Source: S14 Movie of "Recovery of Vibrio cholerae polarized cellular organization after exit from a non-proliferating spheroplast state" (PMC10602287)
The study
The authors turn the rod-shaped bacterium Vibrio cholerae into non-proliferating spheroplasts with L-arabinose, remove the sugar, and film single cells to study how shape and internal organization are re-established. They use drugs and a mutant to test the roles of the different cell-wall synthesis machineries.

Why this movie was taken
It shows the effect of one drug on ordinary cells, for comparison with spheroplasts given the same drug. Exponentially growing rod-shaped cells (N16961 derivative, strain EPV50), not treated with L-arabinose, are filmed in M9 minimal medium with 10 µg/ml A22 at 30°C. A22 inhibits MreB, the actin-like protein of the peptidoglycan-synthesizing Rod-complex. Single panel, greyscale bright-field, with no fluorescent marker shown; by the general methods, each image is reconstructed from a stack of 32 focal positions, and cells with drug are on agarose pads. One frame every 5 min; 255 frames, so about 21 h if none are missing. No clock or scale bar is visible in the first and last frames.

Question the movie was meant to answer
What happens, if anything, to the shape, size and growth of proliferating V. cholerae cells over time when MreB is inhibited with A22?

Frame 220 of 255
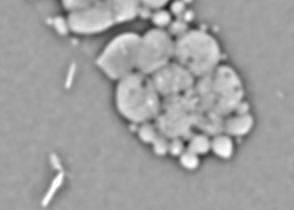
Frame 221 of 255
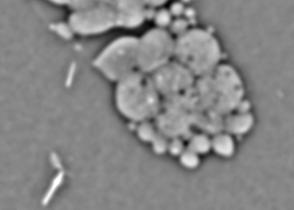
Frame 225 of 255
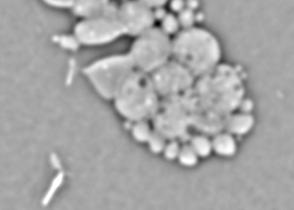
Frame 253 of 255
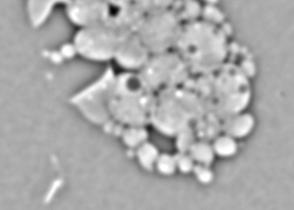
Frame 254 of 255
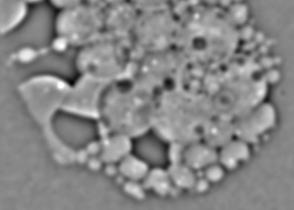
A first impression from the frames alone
Pointed, concave-edged cells arise in two colonies, resembling pinned films rather than turgid cells. Seen: the extruded body changes from round (frame 203) to a beaked wedge (220-253). In frame 254 its place holds concave sheets with a thin arm. At the far edge of the neighbouring colony, another angular, pointed outline with a concave side is visible at about frames 232-253, so this is probably not a single accident. Established: internal pressure makes a free, uniform envelope bulge outward. Inference: these bodies may have low turgor, adhere to pad or glass, and be stretched between contact points by colony expansion. A rigid sculpted wall or several overlapping cells could give similar outlines.

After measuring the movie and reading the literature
Pointed, hollow-sided bacteria after wall-drug treatment are real
In one film, three cholera bacteria swollen by a cell-wall drug took on sharp corners and slightly hollow sides, for reasons this film cannot show; the paper's own figure pictures one similar cell standing alone under a different drug, so stretching by a crowd is not always needed.

What is missing comes first: nothing in this movie measures pressure, adhesion, height or wall, so the cause of these shapes is untested. A search for an outer membrane ring around the pointed bodies found none in 0 of 3 cases, and the dark image halo makes that search weak.

What is seen: V. cholerae rods given the MreB inhibitor A22 swell into rounded bodies, and three of them, in two colonies of one movie, acquire a sharp corner with a straight or hollow side. The main body is round at frame 202; its corner narrows from 109 to 58 degrees between 208 and 231, reopens to 86 at 238 and sharpens again. Its sides go from bulging 4-6 pixels to hollow by 1-2.5 pixels, but one side is convex again at 233-237 and both are straight at 245-249. The neighbouring body is clear by eye, but cut by the image edge and its later measurements do not confirm the hollow. A third, which the first reader missed, is on the right flank at 80-133, with a measured hollow of only 0.5-1.1 pixels.

The third body rounds up between frames 133 and 134 and is gone by 135. It had already dimmed for two frames before rounding, while a control cell did not fall comparably. Something held the shape and failed: a leaking, breaking wall fits, and so does a released attachment. This happened in 1 of 3 bodies.

The pinned-film idea is neither shown nor excluded. The main tip moves at 1.5-4.5 pixels per frame until 240 and then stays still; motion relative to the colony was not measured. Stretching by a colony is not always required: Fig 2A shows one lone cefsulodin-treated spheroplast with corners and hollow sides inside a faint round ring, and S11 and S7 each show cornered, notched cells by eye. S15, S16 and S17 show corners that are mainly convex, so the only other A22 movie opened lacks the hollow wedge. Earlier work found cytoplasm pushed aside by periplasm under a mostly circular outer membrane in V. cholerae spheres (PMC4401780). By analogy I favour, at about 40%, an uneven envelope whose cytoplasm is the bright outline.

Frame 254 is a jump and 255 repeats it, so its sheets are not an end state.

The text mentions lemon-shaped cells that become spherical until lysis. I looked at Fig 2 only; it already pictures this kind of outline under another drug. What remains new is three A22 cases in rods.

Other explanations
(1) Low-turgor film pinned to glass or pad and stretched by colony growth (first reader), about 30%. For: main tip still at 240-253 while the colony changes; sides straight to weakly concave; the third wedge rounds in one frame, as a released body would. Against: the tip moves during most of the episode (although it could be pinned to a moving neighbour); the wedge grew from a strongly convex bleb; third wedge dimmed for 2 frames before rounding, which fits leakage as well as release; a concave polygon occurs in a lone cell under another drug, so colony stretching is not always required. That does not exclude it in S14. Decisive tests (height, membrane and adhesion markers, osmotic shock) cannot be run here.
(2) Stiff, patchy wall or old pole remnants holding corners under normal pressure, about 20%. For: persistent corners in S15-S17; dimming, rounding and loss of the third wedge fits wall failure and lysis. Against: the main corner moves and changes angle; blebs in PMC4401780 lacked wall label (other antibiotics).
(3) Overlapping convex cells or reconstruction artefact, about 10%. For: small lobes appear under the wedge at 230-246; frame 254 may be several bodies. Against: continuous outline over tens of frames and a single-cell match in Fig 2A.

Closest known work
PMC10602287 (source; opened): nearest. Same species and imaging, the same kind of angular, concave outline pictured in Fig 2A; differs in drug (cefsulodin), starting state (spheroplast) and lone cell. PMC4401780 (passages opened): V. cholerae spheres after wall antibiotics, blebs without wall label, cytoplasm pushed aside by periplasm, outer membrane mostly circular; no pointed wedges in passages read. What is left as new: three such outlines in A22-treated rods in colonies, with a moving corner in one and rounding then loss in another. Abstract openings only, not opened: PMC4471898 (E. coli flattened by compression), PMC7264237 (vacuoles in enlarging spheroplasts), PMC10469335 (outer membrane and shape).

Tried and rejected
Automatic tip searches picked debris or cell-cell junctions (a check after frame 233); replaced by seeded tracking ignoring short contours. Neighbour track after 235 not used as support. Watershed areas after 210 and neighbouring-cell areas rejected, so no claim about flow into the bleb. Search for a faint outer ring in S14: 0 of 3, weak. Tracing wedge 253 into the sheets of 254: rejected because of the discontinuity. Searches on L-form adhesion and A22 giant cells gave no direct match in titles and abstracts. Not run: measurement in the other movies, an untreated colony, tip motion relative to the colony.

